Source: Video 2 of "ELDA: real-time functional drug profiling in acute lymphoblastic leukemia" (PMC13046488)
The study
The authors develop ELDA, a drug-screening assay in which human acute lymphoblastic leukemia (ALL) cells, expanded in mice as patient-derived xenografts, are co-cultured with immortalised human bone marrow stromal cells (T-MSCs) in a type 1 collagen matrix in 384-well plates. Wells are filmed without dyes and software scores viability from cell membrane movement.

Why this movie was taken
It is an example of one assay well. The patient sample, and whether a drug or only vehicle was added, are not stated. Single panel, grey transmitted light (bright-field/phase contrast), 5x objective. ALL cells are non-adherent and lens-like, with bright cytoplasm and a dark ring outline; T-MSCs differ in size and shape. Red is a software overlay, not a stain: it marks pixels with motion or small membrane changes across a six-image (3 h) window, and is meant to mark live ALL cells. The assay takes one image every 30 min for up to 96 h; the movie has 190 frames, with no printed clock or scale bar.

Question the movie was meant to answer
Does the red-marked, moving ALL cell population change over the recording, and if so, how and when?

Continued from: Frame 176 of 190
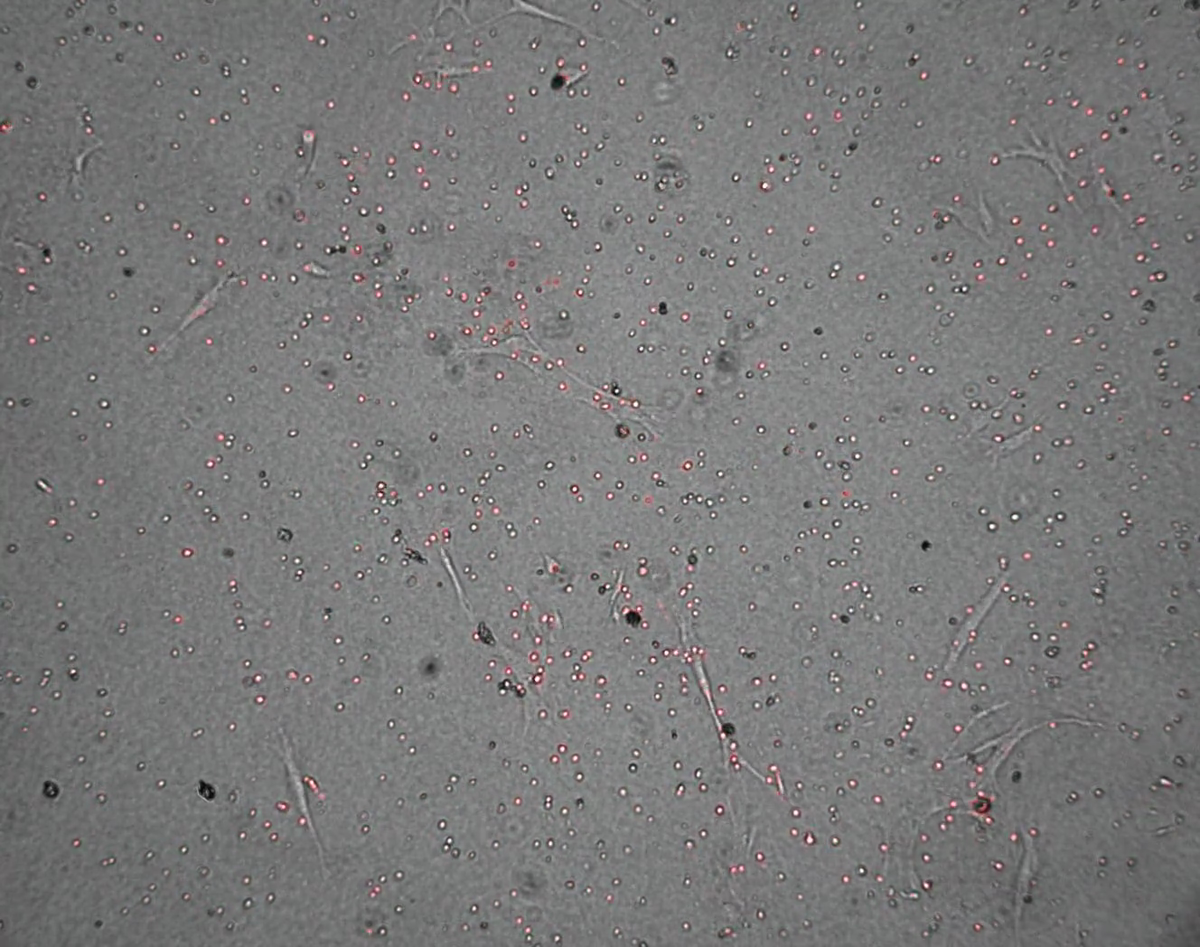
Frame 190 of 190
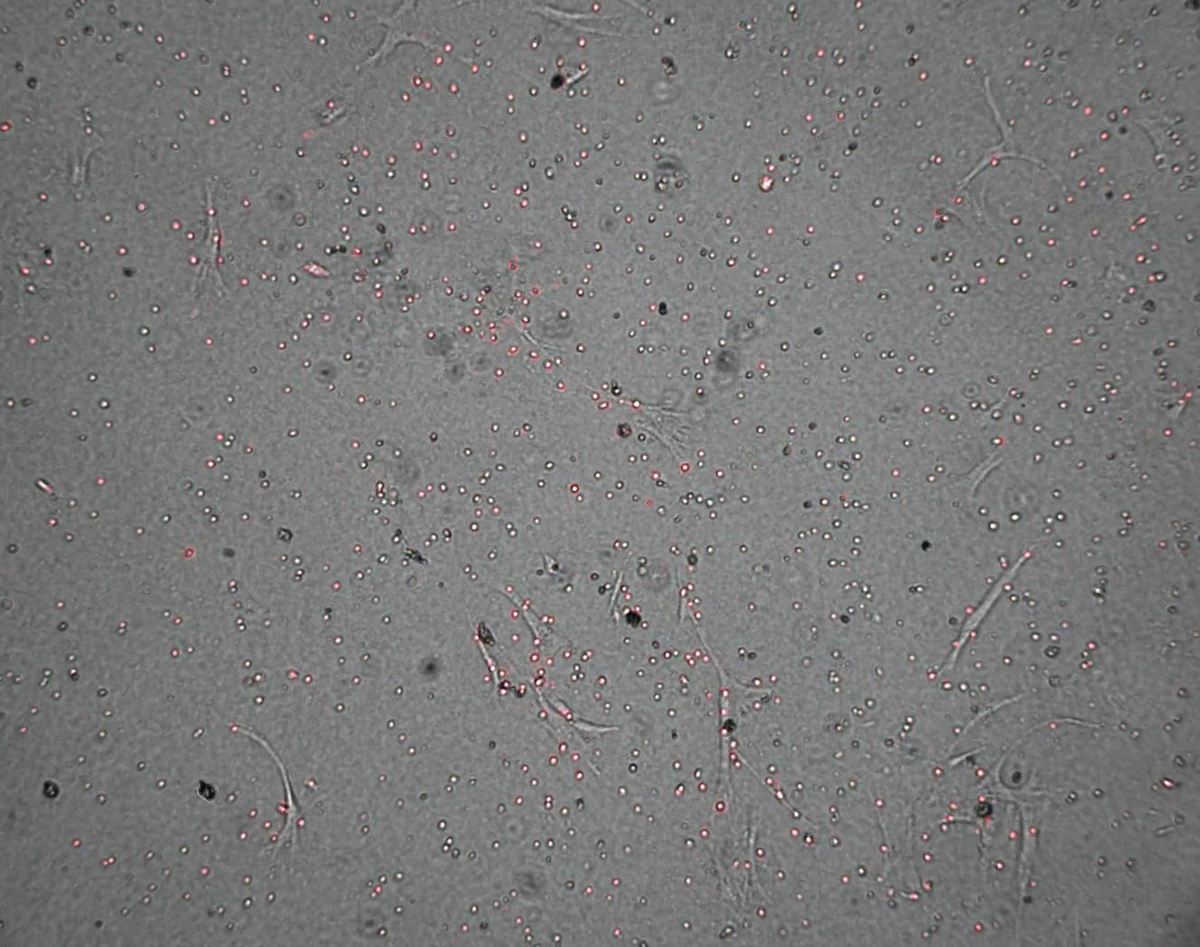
The lymphoblasts end the recording, at about 94.5 hours, with a reduced but surviving active population. About three in ten bright-centred cells still carry motion-marked rims among many intact, silent ones, and the small recovery I noted earlier does not continue. Over the whole movie, activity began to fall at about 10 hours, fell fastest until about 32 hours, then more slowly, and levelled off at about 60 hours, with neither abrupt collapse nor expansion. Dark, opaque bodies have accumulated since about 32 hours, so part of the loss is probably death. Drug effect, inadequate support and quiescence remain possible without a control or viability marker.

The T-MSCs stay vigorous. The left spindle draws up its tail and crawls upward into a forked form. The stromal strand above the centre loses its left arm within about two hours, probably by contractile release, while nearby lymphoblasts keep their places. In the lower centre, branched cells extend new arms through the persistent marked patch. At lower right, a dark, probably dead body held among stromal processes loses most of its marking near the end, so its earlier signal was probably passive tugging, another sign that marking alone does not prove viability.

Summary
This well models leukemic marrow: non-adherent ALL lymphoblasts sit in collagen among T-MSCs, which can support them through contact and soluble factors. A living lymphoblast remodels its actomyosin cortex, and the motion overlay reads the resulting membrane shifts.

About 70–75% of some thousand bright-centred cells are marked for the first several hours. Net loss begins at about 10 h and is well-wide by 17 h. The marked share is about 44% at 32 h and 38% at 39.5 h, then settles near 30% from about 60 h, with a small rise around 82–87 h that does not last. Most silent lymphoblasts stay in place, and the number of bright-centred bodies falls by only about a tenth, so loss of movement does not by itself prove death. The authors describe this well as progressive loss of viability.

The T-MSCs stay vigorous throughout, crawling, branching, aligning and releasing their tails. They also proliferate: rounding followed by two bodies is visible at about 18.5–19, 35–35.5, 40–40.5, 58.5–59, 61.5–62 and 68.5–70 h, with a probable further division at 70–71.5 h. This argues against general toxicity but does not exclude a drug, because the authors report that most drugs lethal to ALL cells spared T-MSCs.

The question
Yes, the marked population changes: it shrinks gradually and unevenly, without abrupt collapse or sustained expansion. It peaks in the first few hours, falls fastest between about 10 and 32 h, falls more slowly to about 60 h, then holds. Total marked area drops to less than a fifth of its peak, more than the number of marked cells, so the late marks are also smaller and the survivors may be less active. The mid-right and mid-left end quietest; the lower centre declines last.

The companion wells place this rate. In the authors' example of viable cells, about half the cells are still marked at the end. In the bortezomib well most marking is gone by 12.5 h, while the idarubicin well declines gradually to a similar level. This well therefore resembles a gradual loss, though the wells may differ in sample.

When and how much are clear; why is not. Moving T-MSCs add marking, silent cells may be quiescent, and without treatment information, a matched control or a death marker the cause stays open.

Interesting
Late marked lymphoblasts are often found near T-MSCs, as in the lower centre of frames 128 and 190. Stroma could sustain them or merely tug them. I have low to moderate confidence in a survival effect, because some stayed active after stroma left, and in one other co-culture soluble factors supported an ALL line as well as contact did (PMC12325993). Compare marking with distance to stroma, add a death dye, and block CXCR4 or integrins.

Some silent lymphoblasts may be quiescent: they persist intact for days, and a few dozen regained marks at about 80–88 h. In other work, ALL cells on human stroma under dexamethasone shifted toward G0 (PMC11325771). My confidence is low, since traction or focus change could explain the return, and a cell out of the cycle need not stop ruffling. Track single cells with a caspase reporter and ATP or mitochondrial dyes, then recover them and test regrowth.

Dark, opaque bodies accumulate from about 32 h, rising from roughly 5 early to 18 at 63.5 h and 28 at the end, several beside stroma. They could be dying cells, or debris gathered or engulfed by T-MSCs. I am confident that they increase but unsure what they are. Label the lymphoblasts and stroma separately, add annexin V and a pH-sensitive dye, and image by confocal microscopy.

